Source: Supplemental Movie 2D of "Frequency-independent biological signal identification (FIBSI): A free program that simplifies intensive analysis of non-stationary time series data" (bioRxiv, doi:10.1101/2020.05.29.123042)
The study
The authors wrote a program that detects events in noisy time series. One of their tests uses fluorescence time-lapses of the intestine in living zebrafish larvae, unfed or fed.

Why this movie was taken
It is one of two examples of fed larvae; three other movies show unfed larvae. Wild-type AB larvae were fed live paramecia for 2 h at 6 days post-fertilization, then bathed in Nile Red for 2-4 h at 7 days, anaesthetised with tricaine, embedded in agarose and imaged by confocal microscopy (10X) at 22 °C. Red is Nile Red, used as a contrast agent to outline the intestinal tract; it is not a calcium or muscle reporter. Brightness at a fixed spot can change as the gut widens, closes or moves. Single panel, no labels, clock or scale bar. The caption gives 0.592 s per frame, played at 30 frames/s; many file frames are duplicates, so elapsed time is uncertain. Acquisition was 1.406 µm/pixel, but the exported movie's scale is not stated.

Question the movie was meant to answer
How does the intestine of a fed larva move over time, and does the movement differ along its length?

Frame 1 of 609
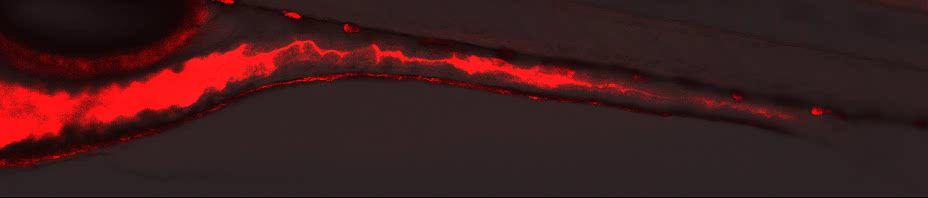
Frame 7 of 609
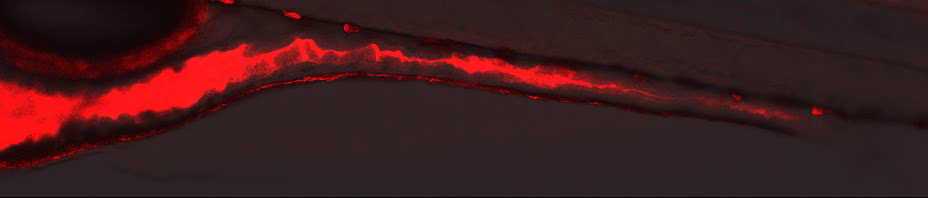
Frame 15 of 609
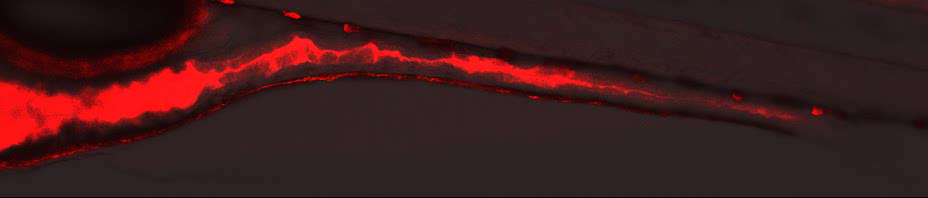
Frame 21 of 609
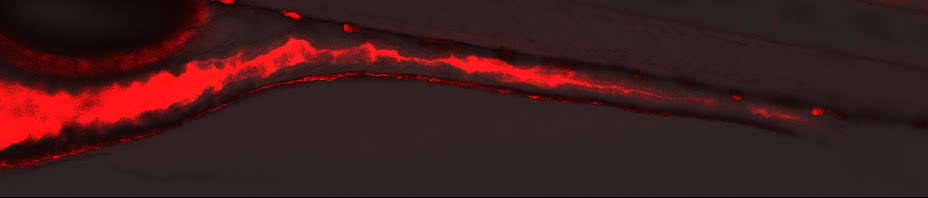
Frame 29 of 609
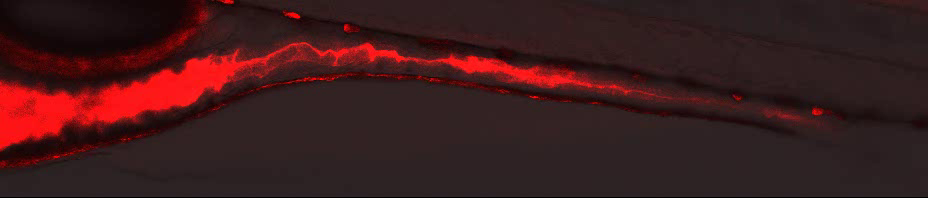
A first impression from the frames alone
Tailward waves may be locked to every third, longer bulb closure rather than running independently. Seen: in the kymograph the closures near frames 15, 95 and 178 are broader, with slow reopening, while those near 46, 74, 211 and 245 are narrow (125 and 153 are intermediate). The broad ones are about 80 frames apart, and each comes roughly 14-22 frames before a noted tailward onset (33, 109, 200). After the quiet period the pattern recurs: a weak, slow dip near 485 precedes the wave at 497, and a broad closure near 562 precedes the one at 575. Inference: one junctional pacemaker may drive both directions at a 3:1 ratio, with a prolonged contraction triggering or marking the antegrade wave. This would weaken the summary's suggestion of separate control. The waves at 281 and 413 fit less well, and the sample is small.

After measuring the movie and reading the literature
Tailward gut waves follow longer bulb squeezes
In one fed zebrafish larva, all seven waves of squeezing that travelled toward the tail followed a longer-than-usual squeeze at one measured spot at the back of the gut bulb, but the four other filmed larvae show neither a strict three-to-one rhythm nor a reliable long-squeeze trigger.

Two tests that the idea needs are not met. A shared pacemaker needs calcium or electrical recording, absent here. Locking across animals was tested and failed in 4 of 4 other larvae (jitter p 0.19-0.52).

The intestine of a larval zebrafish squeezes headward through the bulb and tailward along the midgut, from a zone near the end of the foregut. The first reader proposed that in this fed larva tailward waves follow every third, longer bulb closure.

The observation holds in this one animal. Bulb closures recur about every 30 file frames, fading in mid-movie. Seven tailward waves follow one another at 76-132 frames. At x = 220 the closure before 7 of 7 waves lasts 10.9-13.1 frames against a mean of 7.9 for the others (p < 0.001). The count is not robust along the gut: single closures fail at x 190, 205 and 235, and two of the seven are weak (3% and 8% deep). The excess is graded: 4-5 frames at x 220-235 and about 2 at x 190-205 with hand-listed closures, while automatic detection finds none that is significant at x 180-210.

What is seen is that, in 4 of 7 waves, a rear-bulb closure joins a second closure that moves tailward until the neck shuts. Merging of the two would make one 'broad closure'. Waves at 287, 419 and 505 lack a clear V. Merging, a truly longer contraction and slow refilling are not separated, because Nile Red marks the lumen. Whether a long closure triggers anything is untested.

The timing is fragile. Lags to the bulge at x 400 are tight (10-22 frames, p = 0.013); at the junction they are not (0-16, p = 0.13). Phase tests pass at x 240-260 and 280 and fail at x 200-230. The ratio is 3, 3, 3 and then unclear. It is 3-5 in fed 2E, mostly 3-4 in unfed 2B and 2 in 6 of 7 intervals in unfed 2A. Isolated duration hits in 2B and 2E do not make a repeat, but with five to eight waves per movie a weak coupling could be missed.

Figs 3, 4 and S3 already place both directions at a pacemaker-like region, and the nearest paper opened credits two-way spread to earlier work. Left as new is the duration association in 1 of 5 larvae. The Holmberg originals were not read.

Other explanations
(1) A truly prolonged contraction triggers the tailward wave: for, 7 of 7 at x 220 and the upstream excess; against, 7 of 7 fails at x 190, 205 and 235, automatic tests are null at x 180-210, and no reliable repeat in 4 movies; 0.2. Cause is untested. (2) Independent bulb and midgut rhythms aligned by chance: for, jitter p 0.19-0.52 in the four other movies, junction lags p 0.13, most phase tests at x 200-230 null; against, duration and x = 400 lags in 2D; 0.4 for the timing. (3) Slow passive refilling after dye is moved away or while the neck is shut: untested, since Nile Red marks lumen, not muscle; may contribute. (4) Stronger contractions simply last longer: depths are somewhat greater before waves, but the closures at 45 (depth 0.41, 7.9 frames) and 15 (0.36, 13.1) go the other way; not excluded. (5) Imaging artefact: frames are unique and strong closures remove 30-45% of the signal; 0.03, but bulb saturation could alter widths.

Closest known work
Nearest opened: PMC7859111 (matching passages), a review stating, citing Holmberg 2003, that in larval zebrafish retrograde and anterograde contractions spread in both directions from the mid intestine. Same: two-way spread from one zone. What is left as new: the longer closure before 7 of 7 tailward waves at one position in one larva. PMC6357389 (opened at passages): bulb to upper-intestine transition as the place where propulsion direction changes; no timing relation. PMC6568239 (opened at passages): ballan wrasse contractions in both directions; no locking in passages read. PMC13248669 (opened, no match for the words searched). PMC7817771 and PMC4740389 (not opened; abstracts): fast myogenic waves clustered into a slower rhythm in mouse; coupled-oscillator model of the pacemaker network. Holmberg 2003 and 2007 were not read, and their maps could already show paired waves.

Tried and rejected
Strict 3:1: counts vary within 2D (2-4), 2B (3-4, last 1) and 2E (3-5), and are 2 in 6 of 7 intervals of 2A. Locking across animals: triggered averages look coherent by eye, but jitter surrogates give p 0.05 (2D), 0.52 (2E), 0.19 (2B), 0.47 (2C), 0.33 (2A); circular shift gives 0.10, 0.77, 0.001, 0.49, 0.18, and the 2B result is not upheld by jitter. In 2C a shuffle test gave p 0.036 on only two phases. Longer interval after a wave: 34 v 28 frames in 2D at x 220 but 31 v 29 and 30 v 28 upstream; 41 v 28 in 2E; 25 v 24 in 2B; 33-39 v 29-39 in 2C; about 50 v 24-30 in 2A; inconsistent. Some automatic widths were nonsense (over 100 frames), so rank tests were used in a check. Many positions, movies and statistics were tried, uncorrected. Not run: a held-out position chosen in advance, more larvae, calcium imaging.

